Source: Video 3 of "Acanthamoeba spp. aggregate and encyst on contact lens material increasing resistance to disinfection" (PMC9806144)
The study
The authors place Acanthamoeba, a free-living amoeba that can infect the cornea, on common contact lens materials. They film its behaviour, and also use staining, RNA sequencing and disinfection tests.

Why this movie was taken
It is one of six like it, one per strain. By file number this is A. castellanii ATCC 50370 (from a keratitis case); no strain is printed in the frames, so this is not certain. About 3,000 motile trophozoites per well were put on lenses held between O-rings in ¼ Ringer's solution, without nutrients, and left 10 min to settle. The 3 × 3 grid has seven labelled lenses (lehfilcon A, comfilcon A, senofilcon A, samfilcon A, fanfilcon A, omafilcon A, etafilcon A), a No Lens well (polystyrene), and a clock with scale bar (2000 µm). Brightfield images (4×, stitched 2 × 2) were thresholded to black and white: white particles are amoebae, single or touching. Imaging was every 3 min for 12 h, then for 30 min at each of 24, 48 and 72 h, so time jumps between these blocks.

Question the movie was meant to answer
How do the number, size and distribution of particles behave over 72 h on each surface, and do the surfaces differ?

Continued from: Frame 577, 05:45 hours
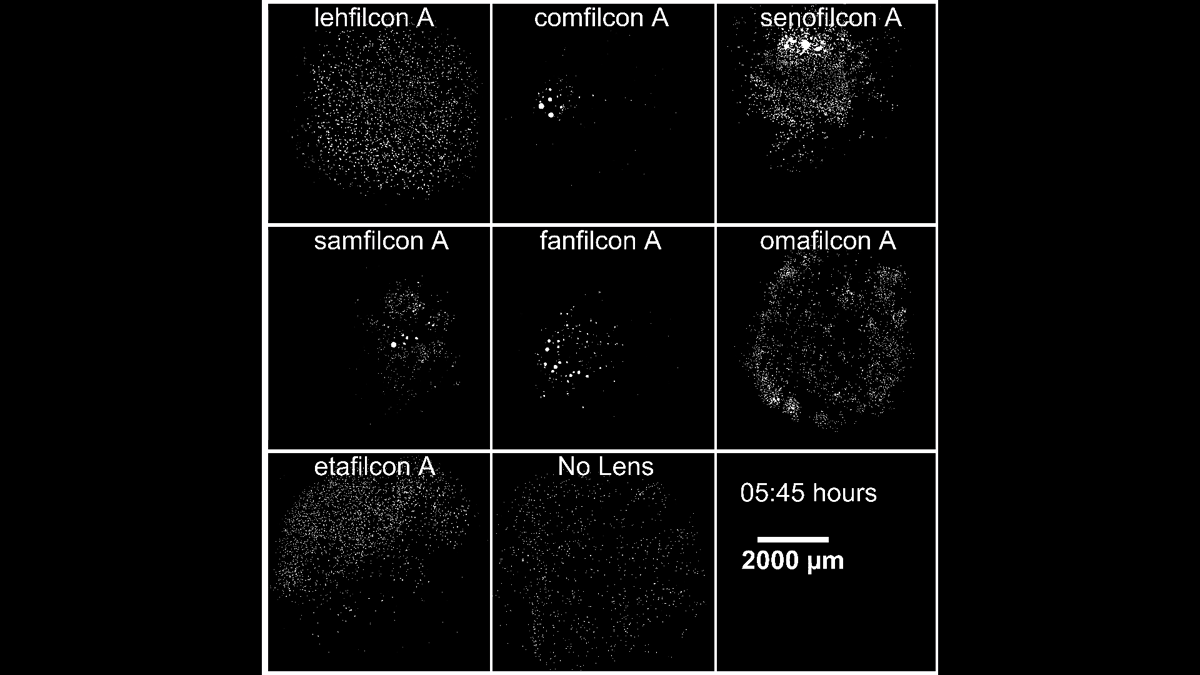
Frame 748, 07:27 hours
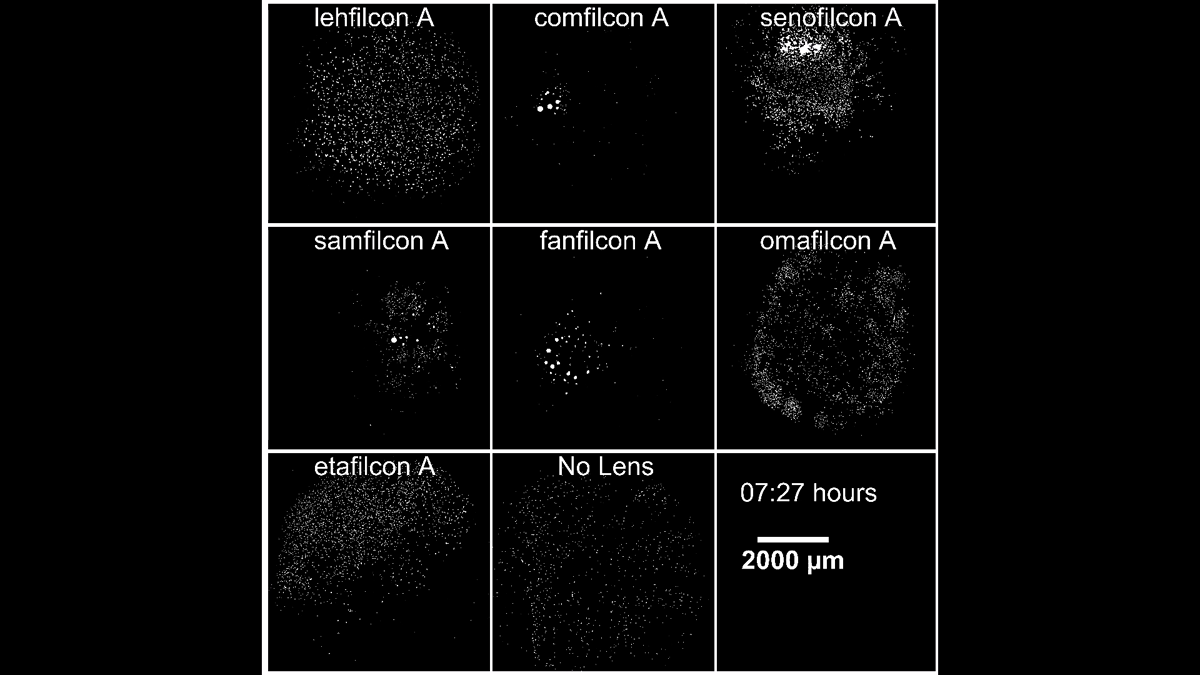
The aggregates are settling into a slower phase, with cohesion and crawling near balance. On comfilcon A, coarsening has almost stalled: four or so rounded clusters persist, and the two largest draw closer, from roughly 400 to under 300 µm, without merging. Few free cells remain between them, so further growth probably depends on whole clusters meeting, which is rarer than recruiting single cells. Fanfilcon A clusters still become somewhat fewer, and samfilcon A's main cluster keeps its form amid released cells.

Senofilcon A cells keep switching: the mass is well joined by 06:36, breaks into coarse specks by 06:54, then re-forms by 07:27 with a solid core as large as before. Weak contacts that repeatedly form and break fit well, though cells hovering near the detection threshold could exaggerate the swings.

Omafilcon A's lower rim clumps continue loosening into fine specks. Lehfilcon A, etafilcon A and polystyrene cells stay dispersed, so by 7.5 hours without food there is still no general shift to clustering.

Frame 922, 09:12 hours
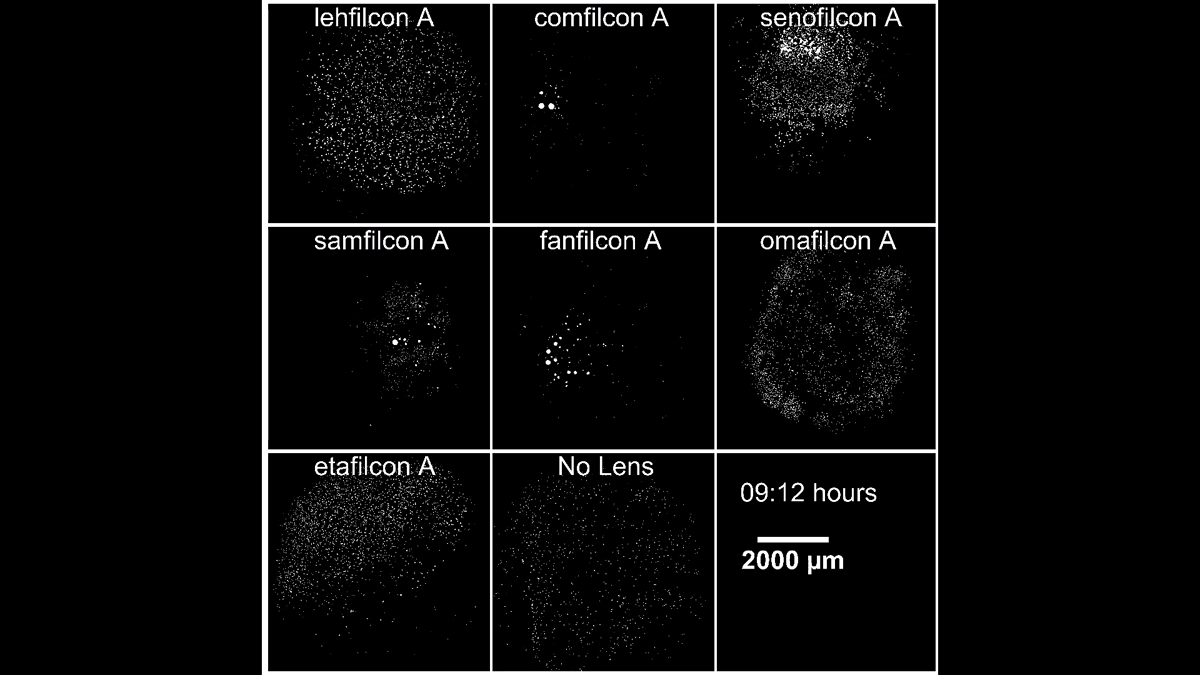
On comfilcon A, the pause in coarsening ends when two amoeba clusters fuse. The third large cluster sits about 250–280 µm from one of the two biggest for nearly an hour, then closes most of that gap in about ten minutes and joins it by 08:36. That final approach, near 15 µm per minute, is about as fast as a single trophozoite crawls (about 12 µm per minute in PMC8398851), so once edge cells bridge the gap they probably pull the masses together quickly. Finding the neighbour, more than towing, seems to be the slow step. The merged pair rounds up over the next half hour or more, leaving two large masses about 280 µm apart and a small satellite. Fanfilcon A clusters also fuse pairwise along one side of the group.

Senofilcon A's mass keeps joining and parting until about 08:30. After that its largest connected region roughly halves and it rejoins only briefly, consistent with weak, reversible contacts. Omafilcon A's rim clumps soften further, while a few more etafilcon A cells appear in its once-cleared zone, probably crawling outward. Samfilcon A, lehfilcon A and polystyrene change little.

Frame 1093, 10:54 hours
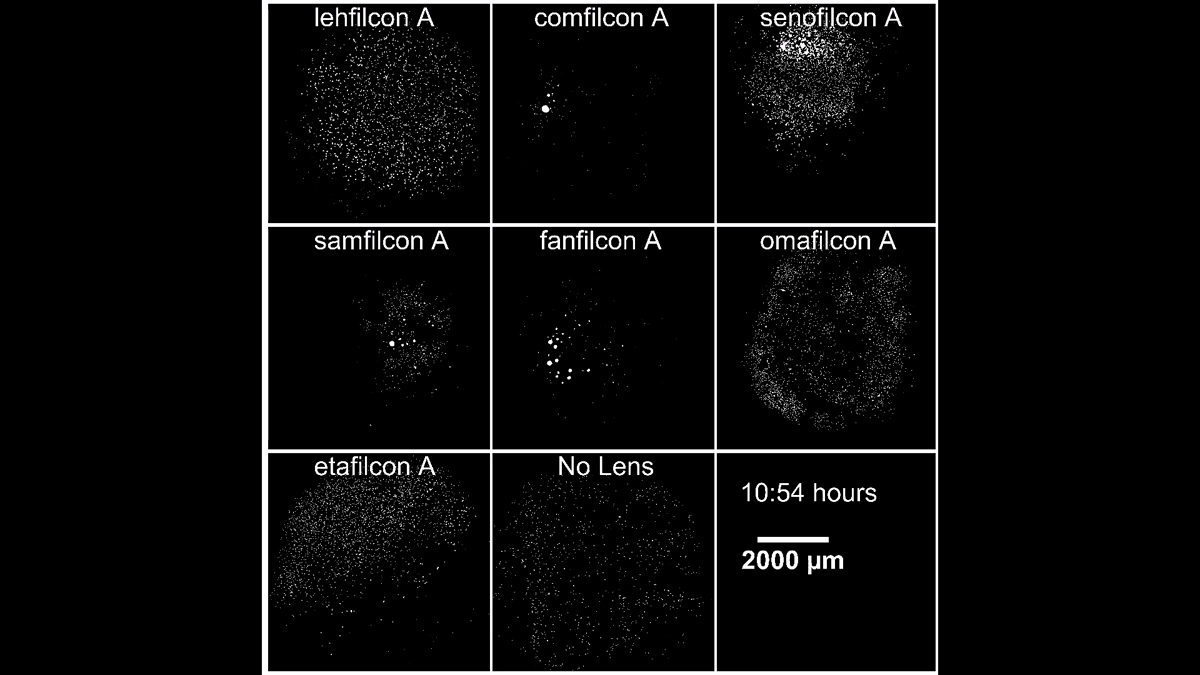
On comfilcon A, the two remaining large amoeba clusters fuse, so their earlier separation was only a delay. They stay roughly 280–300 µm apart until about 09:36, then meet within about six minutes, suggesting that cells bridging the gap pull the masses together. They form a dumbbell about 370 µm long at 09:42, shorten to an oval by about 10:12–10:21, and are nearly round by 10:54, a little over 200 µm across. Such rounding within about an hour suggests that cells remain mobile inside the mass and rearrange to maximise contact with one another, somewhat like a slow liquid drop. The projected area shrinks by about a fifth, which is what two solid mounds or balls of unchanged volume should lose on merging. The clusters are therefore probably three-dimensional, and no growth or cell loss is needed.

Fanfilcon A clusters shift by tens of micrometres, but most large ones stay separate, probably because lens grip or gaps still hold them apart. Senofilcon A cells remain in coarse, fluctuating groups, with only a brief solid mass near 10:30. Samfilcon A's main cluster persists amid dispersed cells, and lehfilcon A, omafilcon A, etafilcon A and polystyrene populations stay spread, so nearly 11 hours of starvation has still not produced aggregation everywhere.

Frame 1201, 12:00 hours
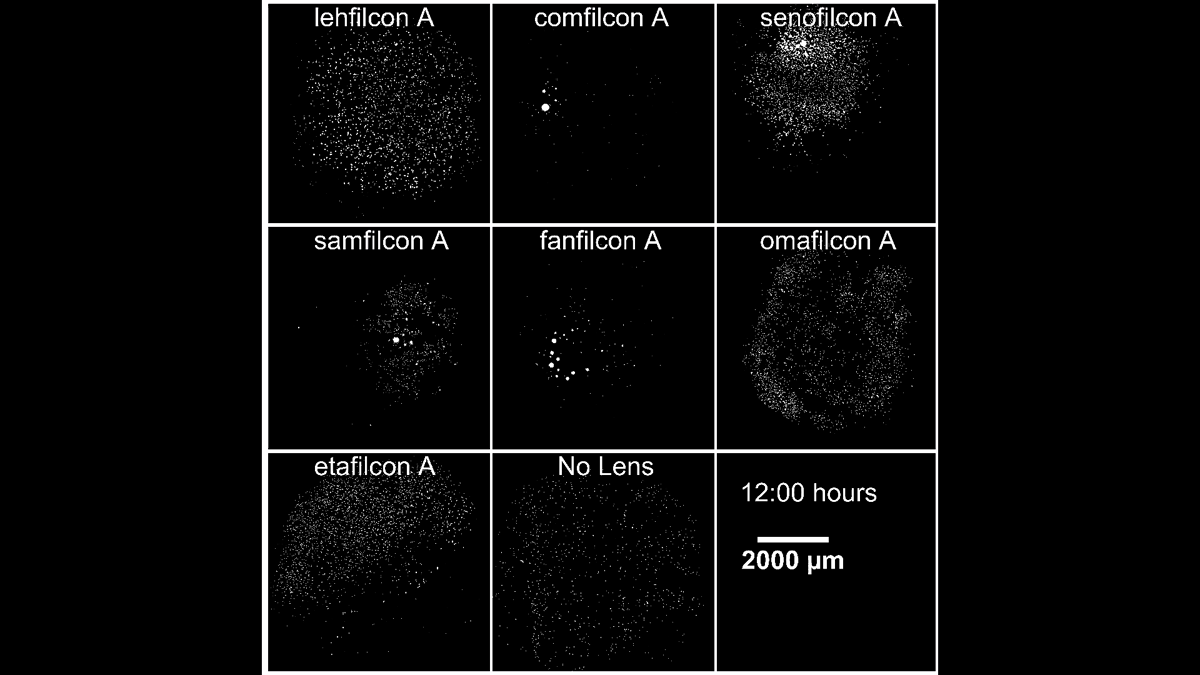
The clusters on comfilcon A and fanfilcon A are holding together while the looser groups elsewhere stay changeable, so cohesion now looks long-lived only on some lenses. On comfilcon A, the fused mass stays round and a little over 200 µm across for the whole hour, while only small satellites shift nearby. With few free cells within reach, it has probably run out of partners. On fanfilcon A the two adjacent clusters at the upper end do not fuse: the smaller creeps away from its larger neighbour, widening their separation from about 200 to 340 µm and nearing the next cluster below. Whole clusters there remain mobile, and closeness does not guarantee fusion.

Senofilcon A cells draw together until about 11:36, then loosen into finer specks, again suggesting weak contacts. Samfilcon A's main cluster and surrounding cells shift together by roughly 100 µm, so the lens probably moved. Lehfilcon A, omafilcon A, etafilcon A and polystyrene cells remain dispersed. Twelve hours of starvation alone has not caused general clustering, and these outlines cannot show whether any cells have begun to encyst.

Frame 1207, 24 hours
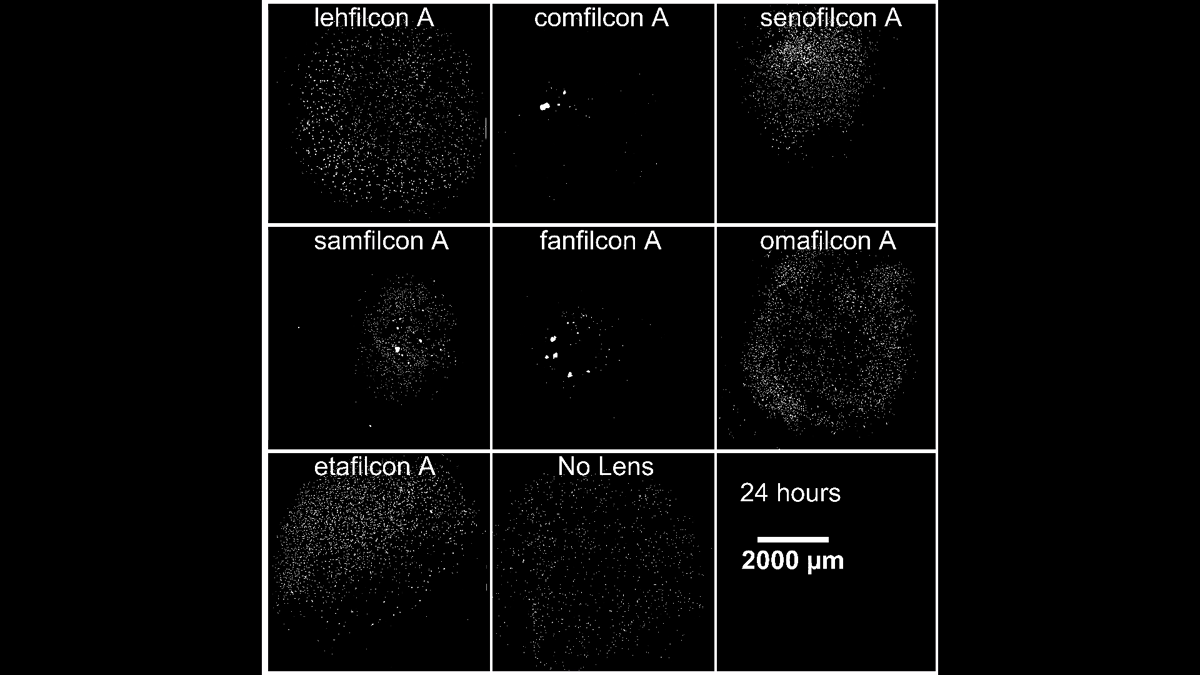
The amoebae have sorted into lasting clusters on two lenses and almost full dispersal elsewhere, although the 12 hours between the recordings were largely unfilmed. On fanfilcon A, the larger clusters are reduced to roughly five with irregular outlines, and free cells are scarcer on both fanfilcon A and comfilcon A. The combined area of the large fanfilcon A clusters hardly changes, so continued capture and fusion explain the fall in number better than wholesale detachment. The comfilcon A mass is no longer round but two-lobed, about 300 µm long, and its satellites have shifted. It may have been caught mid-fusion with a neighbour or be starting to split, or its cells may now rearrange more slowly.

Senofilcon A cells have largely left their coarse groups for fine, separate specks, further evidence of weak contacts. Samfilcon A's main cluster is little smaller, but the cells around it are more numerous and more evenly spread. Omafilcon A keeps its rim band, and lehfilcon A, etafilcon A and polystyrene cells remain dispersed. A full day without food has neither emptied these surfaces nor forced general clustering; encystment remains undetectable here.

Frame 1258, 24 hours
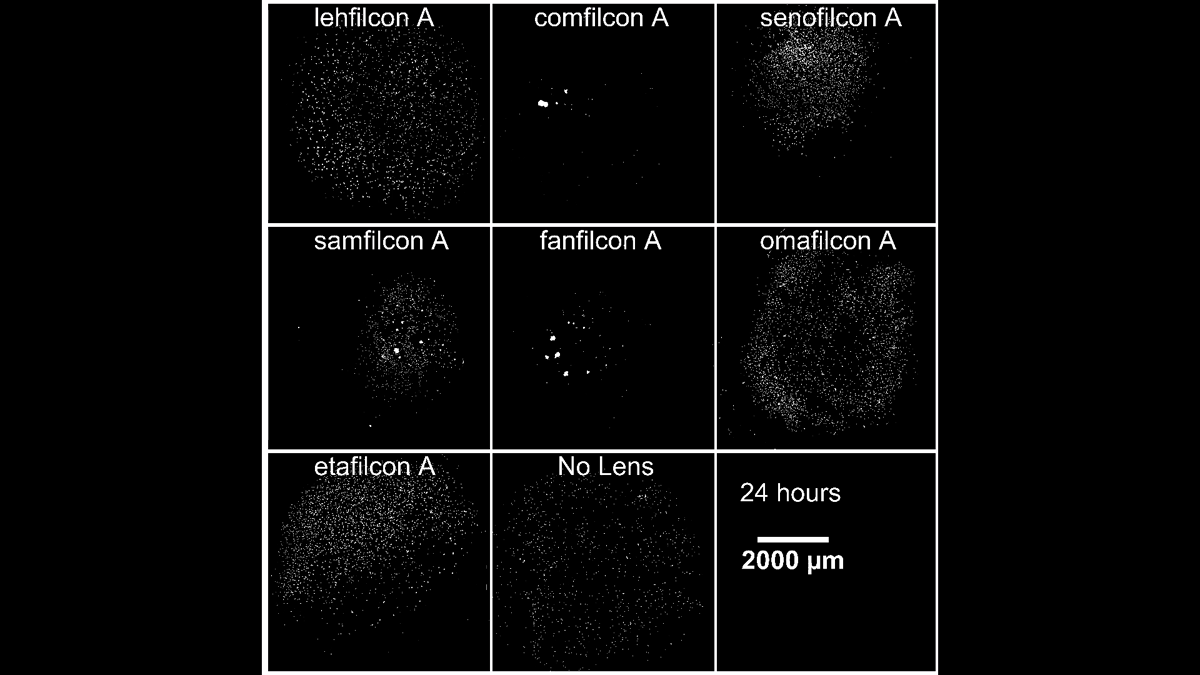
The amoebae remain in the same arrangement through this filmed block, but some aggregates are still moving. The two-lobed mass on comfilcon A neither splits nor rounds up. It turns slightly and keeps its length of about 300 µm, whereas the dumbbell near 10 hours shortened from about 370 to 260 µm within half an hour. This favours slower rearrangement over active splitting, probably because cells are less motile or more tightly held after a day without food. Early encystment is possible but cannot be seen here.

Motility has not stopped everywhere: on fanfilcon A the lowest large cluster creeps steadily by roughly 100 µm, while the clusters above it only jitter about fixed positions. One cluster moving past stationary neighbours cannot be simple sliding of the lens, so its edge cells are probably pulling it along. No clusters fuse.

Samfilcon A's main cluster persists amid separate cells. The other lens populations and polystyrene stay dispersed, with only brief changes in coarseness, so both states are stable over minutes.

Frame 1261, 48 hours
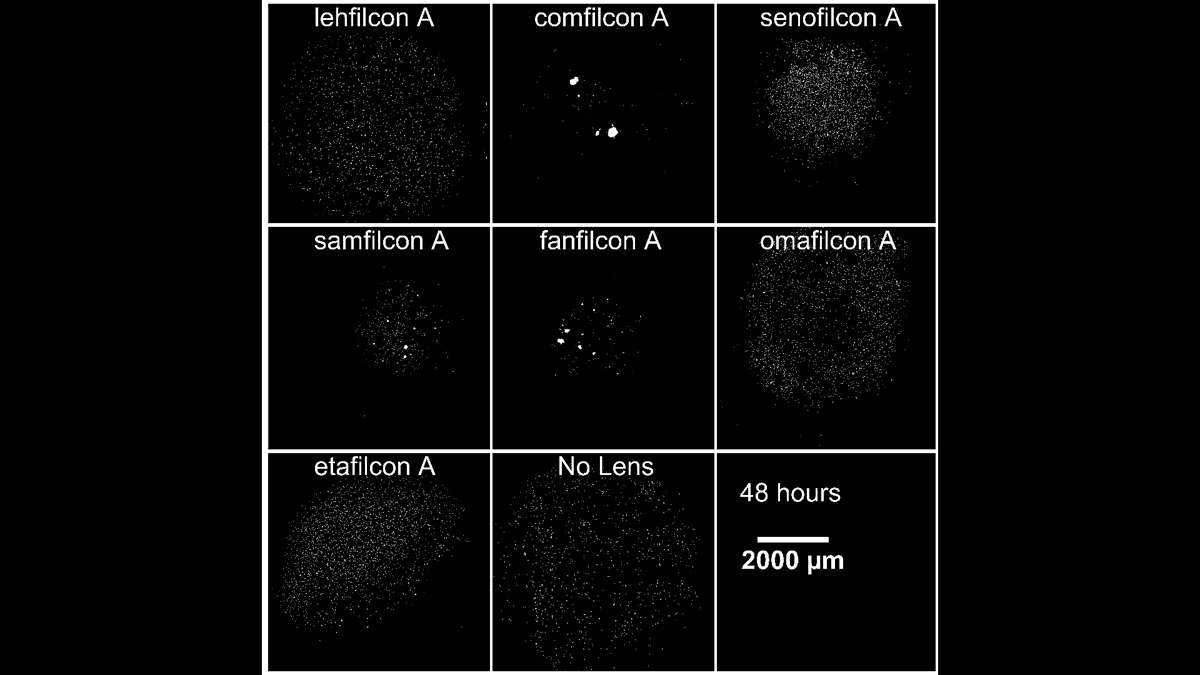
Over this mostly unfilmed day, the amoebae on comfilcon A have added a second large aggregate, so my 12-hour view that the mass there had run out of partners looks wrong. Where one two-lobed mass lay, there are now two compact masses, each roughly 250 µm across and about 1.8 mm apart. One is still lobed and matches the earlier mass in area, while the other is larger, bringing the total to about two and a half times the 24-hour area. Splitting alone cannot explain the gain, and too few free cells were visible at 24 hours to supply it. The lenses themselves have shifted: the cell fields on senofilcon A and omafilcon A are displaced by over half a millimetre in opposite directions, while polystyrene hardly moves. A large cluster carried in from the lens periphery, or brought into focus, is therefore a likelier source than growth without food.

Fanfilcon A keeps fewer clusters, with less total area, amid slightly more scattered specks, suggesting that some cells were released. Samfilcon A loses many detected cells, through detachment or focus. Omafilcon A's rim band evens out, while lehfilcon A, senofilcon A, etafilcon A and polystyrene stay dispersed. The finer specks on lehfilcon A could be cells rounding up or encysting, but thresholding could shrink them too.

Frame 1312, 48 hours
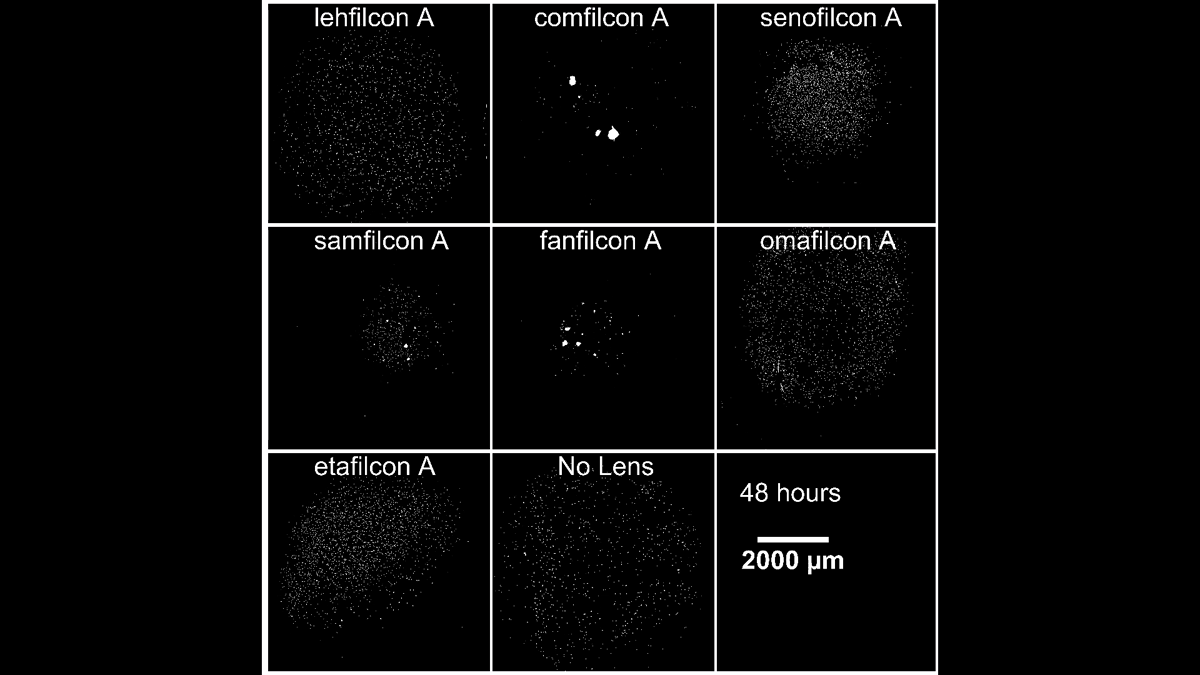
The amoebae are still alive and motile at 48 hours, because their aggregates move independently within this half-hour block. On fanfilcon A, the largest cluster creeps about 130 µm inward while its smaller neighbour shifts about 100 µm toward it, closing their separation from roughly 560 to 370 µm without contact. Since they approach from opposite sides while the next cluster moves much less, lens sliding cannot explain it; cells at their edges are probably pulling on the surface, so a general stop through encystment is unlikely here.

On comfilcon A, the upper mass gradually swings upright. The lower one grows a small point on its upper edge and its projected area rises by nearly a fifth, while its satellite nearly doubles. Few free cells are nearby to supply this, so the masses are probably spreading on the lens or settling into focus, not recruiting. Neither splits, and the satellite stays unfused about 420 µm from the lower mass, so cohesion persists while contents slowly rearrange.

Samfilcon A's small clusters persist, and cells on the other lenses and polystyrene stay dispersed. Short straight streaks near omafilcon A's rim are probably not amoebae.

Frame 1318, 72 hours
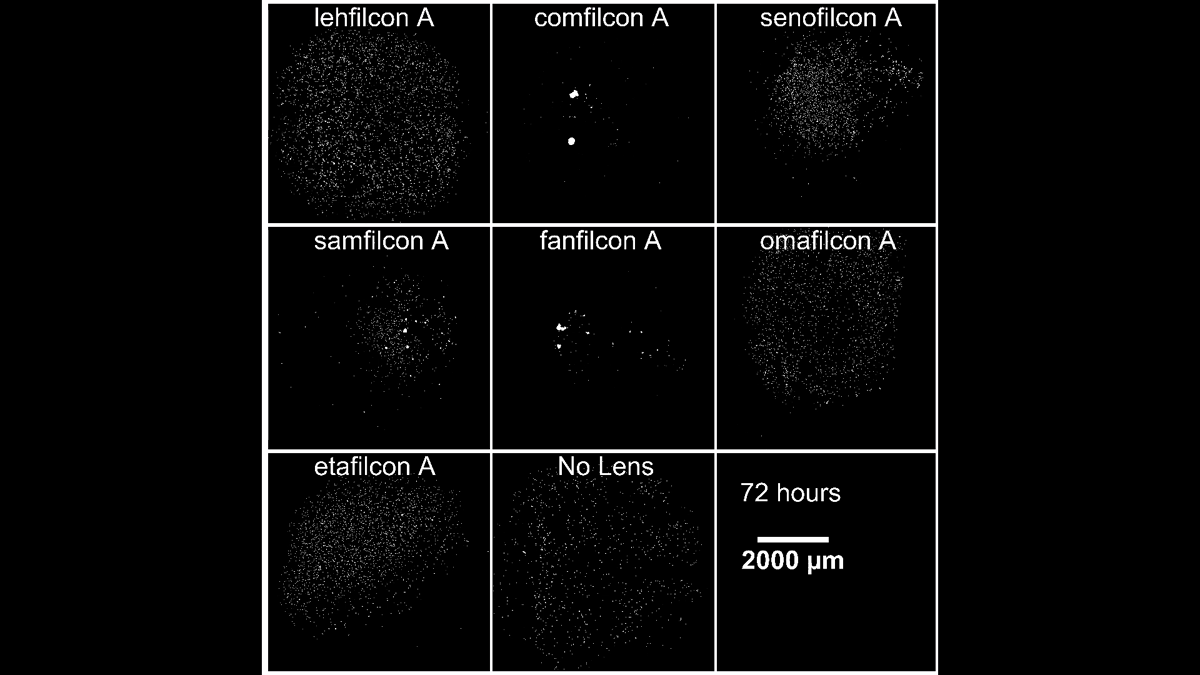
The amoebae keep the same split between lasting clusters and dispersal at 72 hours. On comfilcon A, two compact masses remain but lie about 1.3 mm apart instead of 1.9 mm, and the lower one is rounder and covers less than half its former area. The satellite beside it is gone, but absorbing it should have enlarged the mass, so shedding or tighter packing is likelier, or this may be a different cluster brought into view by another lens shift. On fanfilcon A, three main clusters become a lobed aggregate and one compact cluster, probably through fusion that has not rounded up. Cells there still cohere, but may rearrange slowly.

Detected cells on lehfilcon A rise markedly, by about three quarters, across the whole lens. Better focus or flattening is likelier than division without food, though some division on reserves or debris cannot be excluded. Samfilcon A also regains cells, so detachment alone did not cause its 48-hour loss. Senofilcon A gains an outlying patch, while omafilcon A, etafilcon A and polystyrene stay dispersed. Three days of starvation therefore does not force clustering. Encystment remains unresolved, but another A. castellanii strain of genotype T4 encysted by 20–50% in the same dilute Ringer's solution within 72 hours (PMC12626805), so cysts among these cells are plausible.

